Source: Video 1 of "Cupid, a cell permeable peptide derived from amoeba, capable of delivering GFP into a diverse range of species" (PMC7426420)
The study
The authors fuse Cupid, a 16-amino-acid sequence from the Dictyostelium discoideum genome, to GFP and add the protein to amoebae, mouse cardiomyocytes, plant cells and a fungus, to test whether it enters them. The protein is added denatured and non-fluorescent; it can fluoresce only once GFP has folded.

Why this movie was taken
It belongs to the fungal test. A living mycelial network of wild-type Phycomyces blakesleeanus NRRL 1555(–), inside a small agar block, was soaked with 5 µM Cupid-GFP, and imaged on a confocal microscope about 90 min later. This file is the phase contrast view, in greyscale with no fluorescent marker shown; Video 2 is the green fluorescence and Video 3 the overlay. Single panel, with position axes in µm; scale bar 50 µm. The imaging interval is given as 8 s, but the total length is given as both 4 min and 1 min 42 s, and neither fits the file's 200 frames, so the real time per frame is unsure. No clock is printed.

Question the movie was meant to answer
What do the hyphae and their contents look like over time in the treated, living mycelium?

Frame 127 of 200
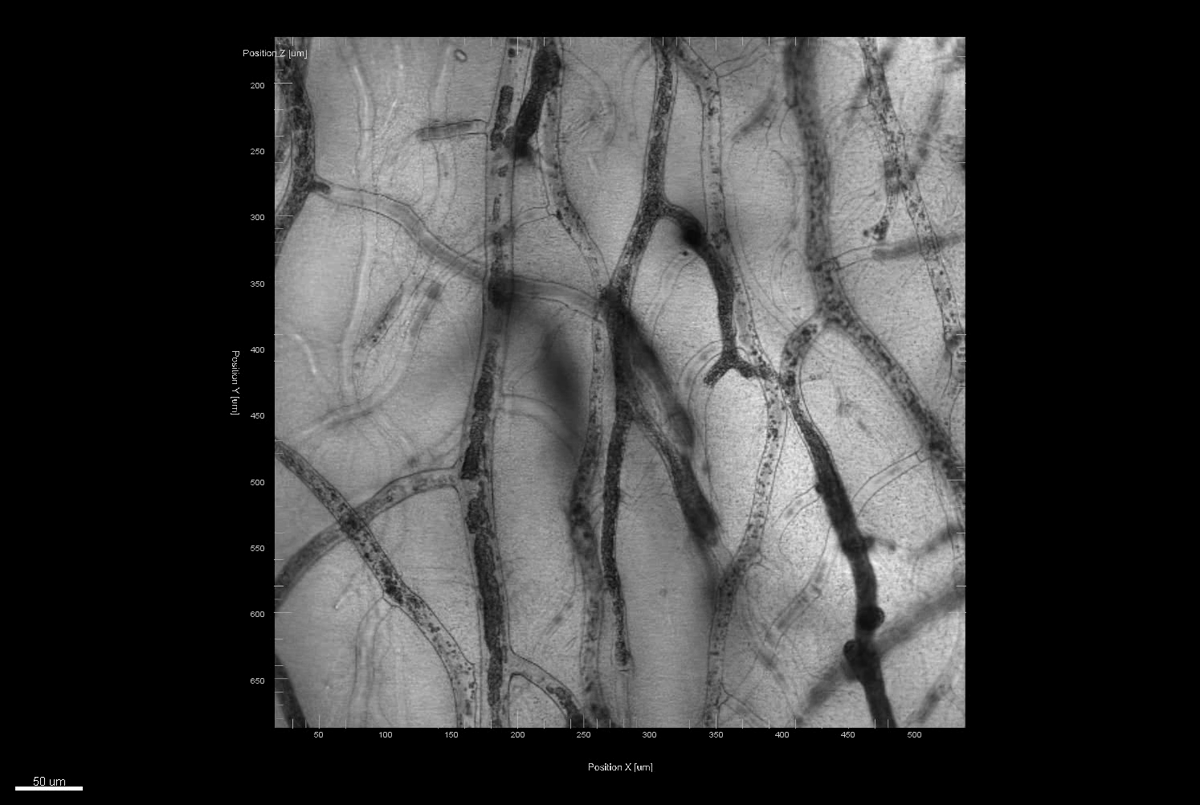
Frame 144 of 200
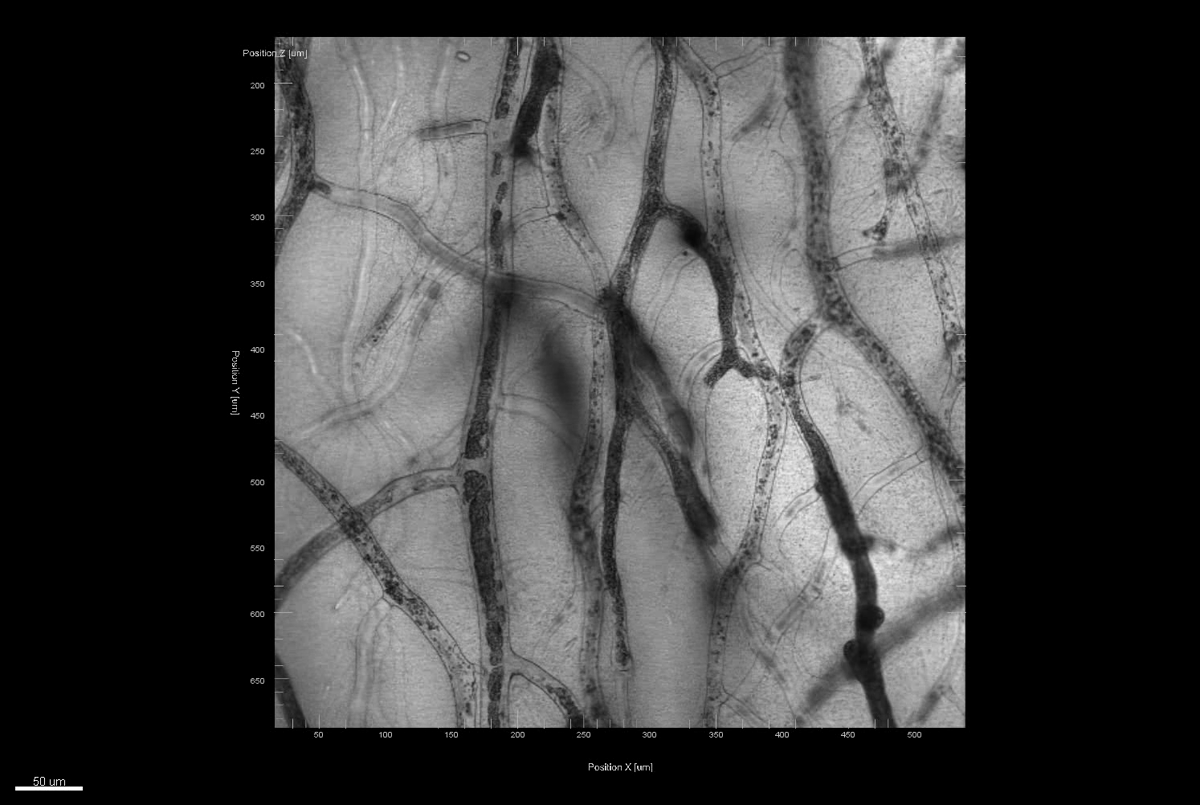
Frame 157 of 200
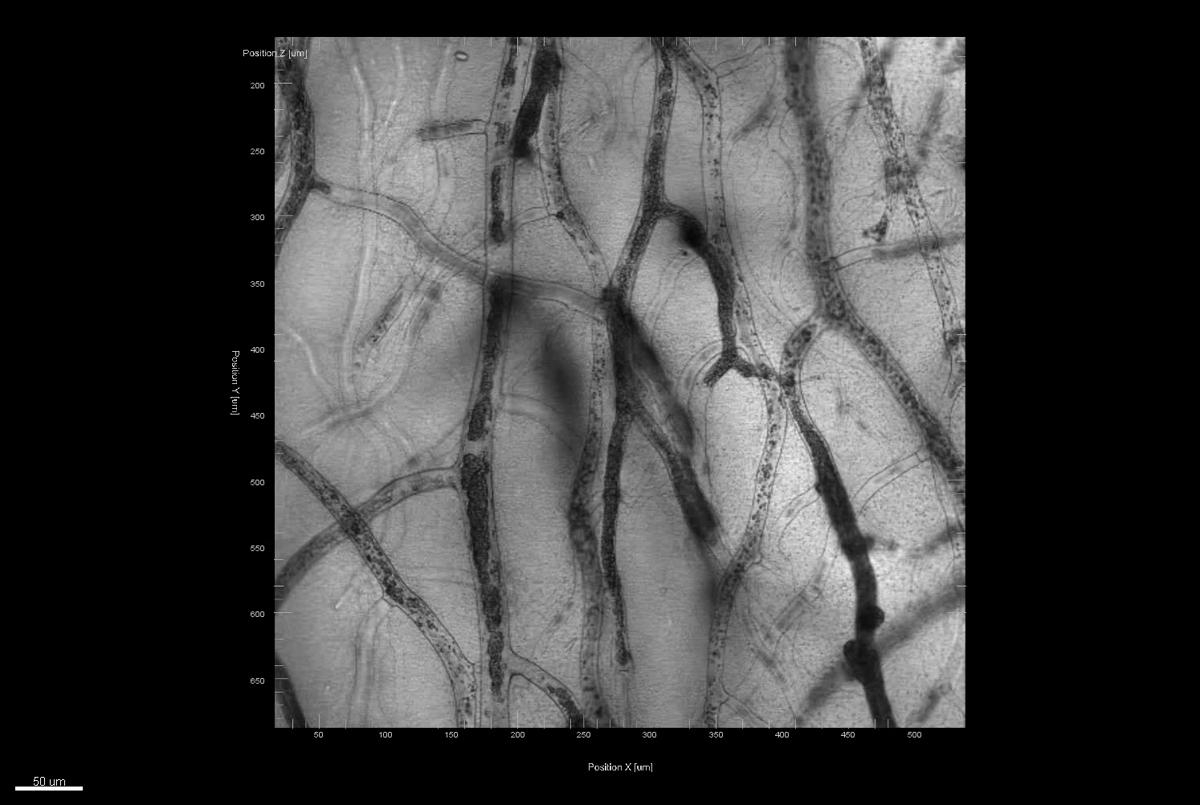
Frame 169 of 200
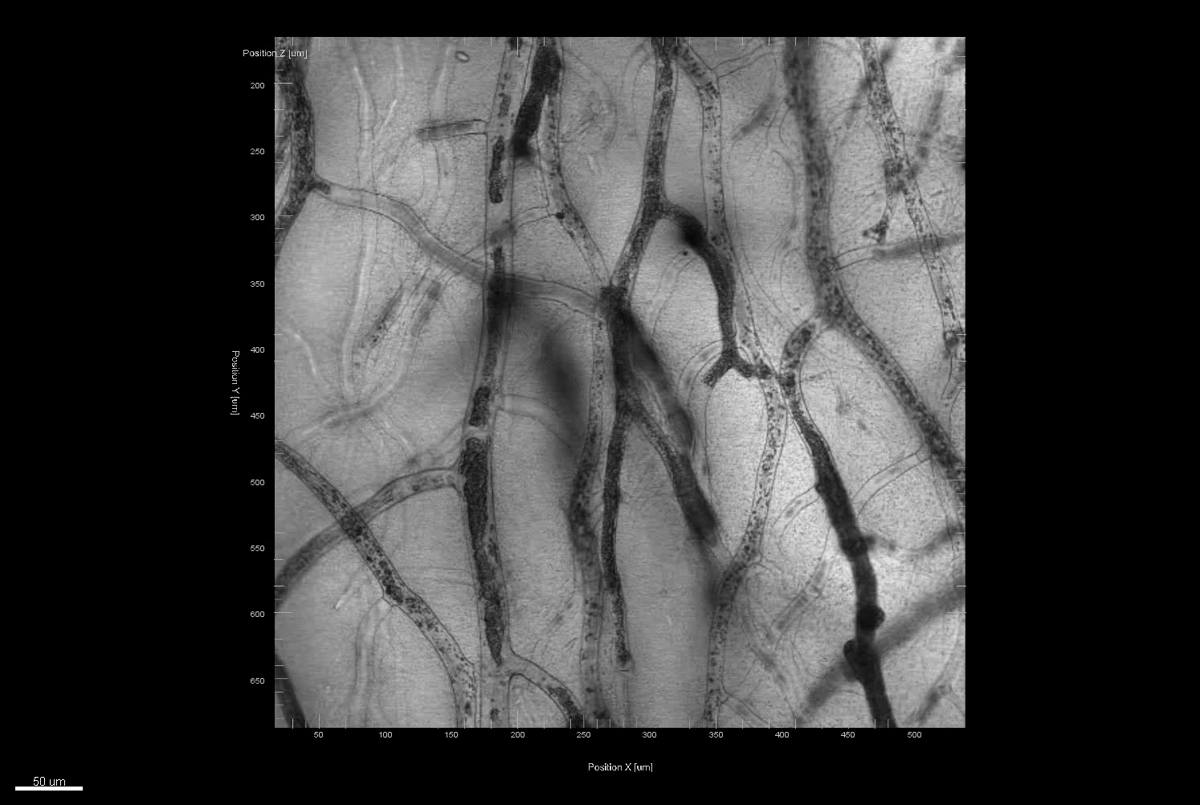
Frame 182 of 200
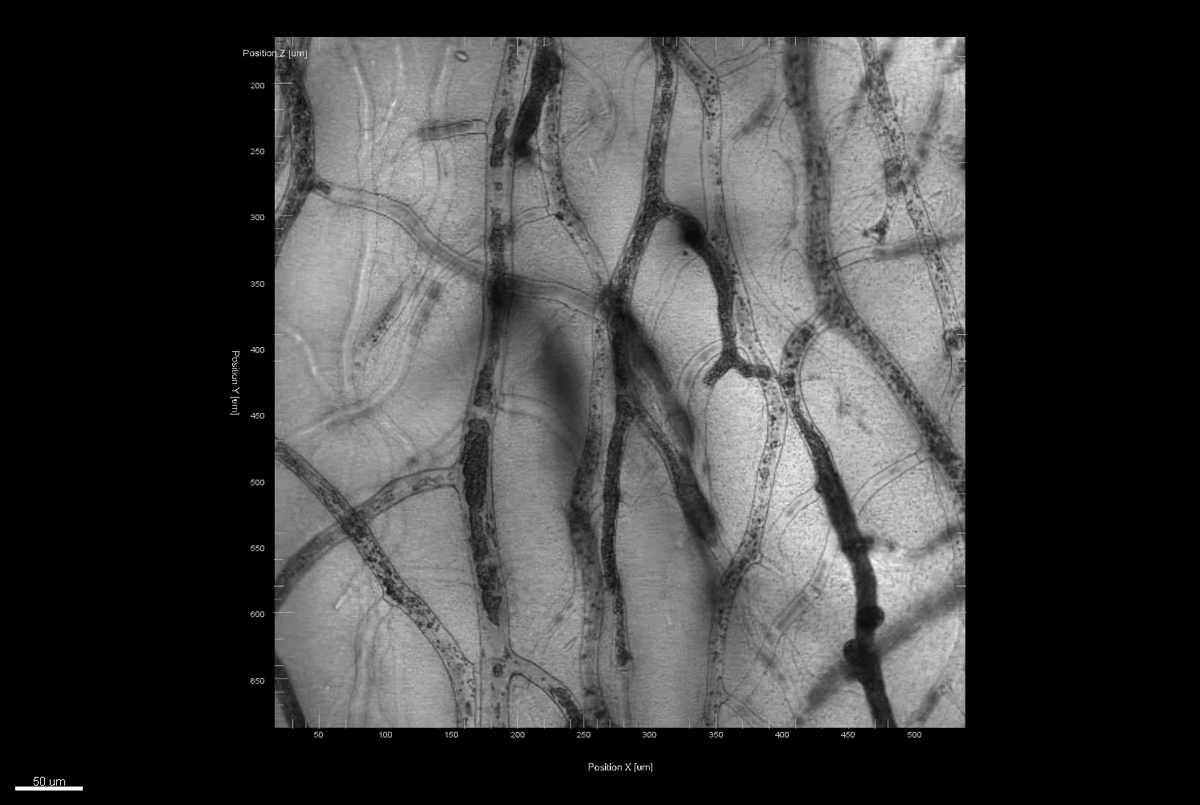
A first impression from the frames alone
A clear gap of about 10 µm survives for 80 frames although the masses around it are squeezed and stretched. Seen: a sharply bounded clear band crosses most of the lumen, narrows as the packet approaches, then travels at about 10 µm length through the upper branch mouth and toward the crossing. It is not squeezed out, even while the packet behind is compressed against it. In the same interval the small clump just ahead of the packet does merge with it (frames 120-144), so masses in this hypha can coalesce. Inference: the gap may be a membrane-bounded vacuole acting as a spacer, whereas the gap that closed was open cytosol. Incompressible trapped fluid with little bypass is the alternative. The distinction matters because the summary reports brighter fluorescence in clear stretches in the fluorescence view: a vacuole would place the signal in a very different compartment from cytosol.

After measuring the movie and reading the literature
Clear gap is GFP-filled open cytosol, not vacuole
A clear band riding between two dark masses in one fungal thread really does persist, but it is full of GFP and granules pass through it, so it looks like a slug of ordinary organelle-poor cytosol rather than a sealed vacuole, although no membrane dye was used.

Three tests could not be run: there is no membrane dye, no photobleaching and no untreated time-lapse. All that follows is one hypha in one recording.

In this streaming Phycomyces hypha, dark masses move upward, separated by clear stretches. The first reader noticed one clear band that outlived its neighbours and proposed a vacuole acting as a spacer. The band is real; the vacuole reading is not supported.

The band is continuous from at least frame 60 to 200. It shortens from 43 µm at frame 91 to 10 µm at frame 136, then stays at about 10-18 µm. It was strongly squeezed before it became stable. The lower mass first moved twice as fast as the column above (2.27 against 1.04 µm/frame); after frame 130 both moved at about 1 µm/frame. An earlier gap repeats this near the same place: 2.20 against 1.26, then 1.10 and 1.10, at 17 µm. So 2 of 2 large gaps stop closing there, and the earlier one later lengthens again. No stiff spacer is needed. Why the flow slows is untested.

Green fluorescence, from the same recording, bears on the contents. Bright phase and bright green coincide at zero lag, r=0.90. The gap has the green level of the gap that closed and of the earlier gap, several times that of the dark masses; the overlay shows it directly.

The first reader's refutation test is largely met. A granule train crosses from column to packet at frames 124-130 in the right lane, well above control. A particle crosses the centre at frame 177.5, scoring -34.6 against -19.5. Before frame 108 tracks cross in all three lanes. After frame 131 neither right nor left lane has a clear crossing by score, so a small left-sided compartment remains possible, as does passage above or below the gap.

On narrowing, integrated green fell 70%, so GFP-bearing liquid left. Against a wholly open gap, mean green rose about 30%; the earlier gap also brightened there, so position may explain it, but partial retention is possible. The later dimming of the gap exceeds field bleaching and is unexplained except by position.

The paper says GFP lies in shared cytoplasm and that contents move both ways, without describing gaps. The nearest paper opened reports antiparallel streams in continuous mycorrhizal hyphae. What remains new is a detailed single example of GFP-rich slugs between GFP-poor masses. It supports a cytosolic location for the signal here, and is of modest interest.

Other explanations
1) Membrane-bounded vacuole as spacer (about 5%). For: clear in phase, sharp edges, stable length, no clear left-lane crossing after frame 131. Against: GFP-bright like every clear stretch; crossings in centre and right lanes; 70% of integrated green lost as it narrowed. The paper reports GFP absent from plant vacuoles.
2) Trapped liquid draining slowly as the gap thins (about 15% as the main reason for survival; contents still cytosol). For: constant length after 131; mean green rise on narrowing. Against: the gap drained from 43 to 10 µm just before, the right lane stays open, and the earlier gap re-lengthened.
3) Granules pass above or below the gap in projection (about 10% for any one crossing). Green falls by nearly half as the train passes, so it lies in or shades the fluorescent volume; a single plane cannot separate these.
4) Dark masses merely shade green (under 5% as a full account): cannot put GFP in the gap.
5) Focus, drift or codec artefact (under 2%): walls stay still; channels agree at zero lag.

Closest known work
Nearest: PMC11882455 (opened, passages): bright-field kymographs of mycorrhizal hyphae show simultaneous antiparallel streams, variable speed and direction switching in one continuous cytoplasm. Same: two-way traffic in an open tube. Left as new: GFP-bright clear slugs between GFP-poor masses in Phycomyces, narrowing near a branch and then holding length, with counter-moving granules crossing; not in the passages read.
PMC6775453 (opened, passages): oomycete nuclei carried by bulk flow while others move independently; nuclei only.
PMC2694278 (opened): commentary on fast streaming through septal pores; no gaps.
PMC2794216 (Neurospora bulk flow carrying nuclei): attempted, not in the open collection.
Eight searches found no paper on this; only openly licensed titles and abstracts are covered.

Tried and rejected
Vacuole spacer: disfavoured by green level and crossings, not formally excluded without a membrane dye. Separate identity for the gap that closed: same green level. Time offset between videos: zero lag best. Duplicate frames: none. First shear scan included gap edges and scored the 177.5 crossing barely above control (-12.7 vs -11.5); rescoring only the gap interior gave -34.6 vs -19.5. Right- and left-lane crossings after frame 131: not established. "GFP concentration unchanged on narrowing": withdrawn; 2-D mean rose about 30%. Lumen widening: not established, width by green threshold unreliable. Window flow speeds are noisy; edge speeds were used instead. Earlier-gap identity is less certain at frames 74-80, where its trace jumps. Speed per second: not attempted.

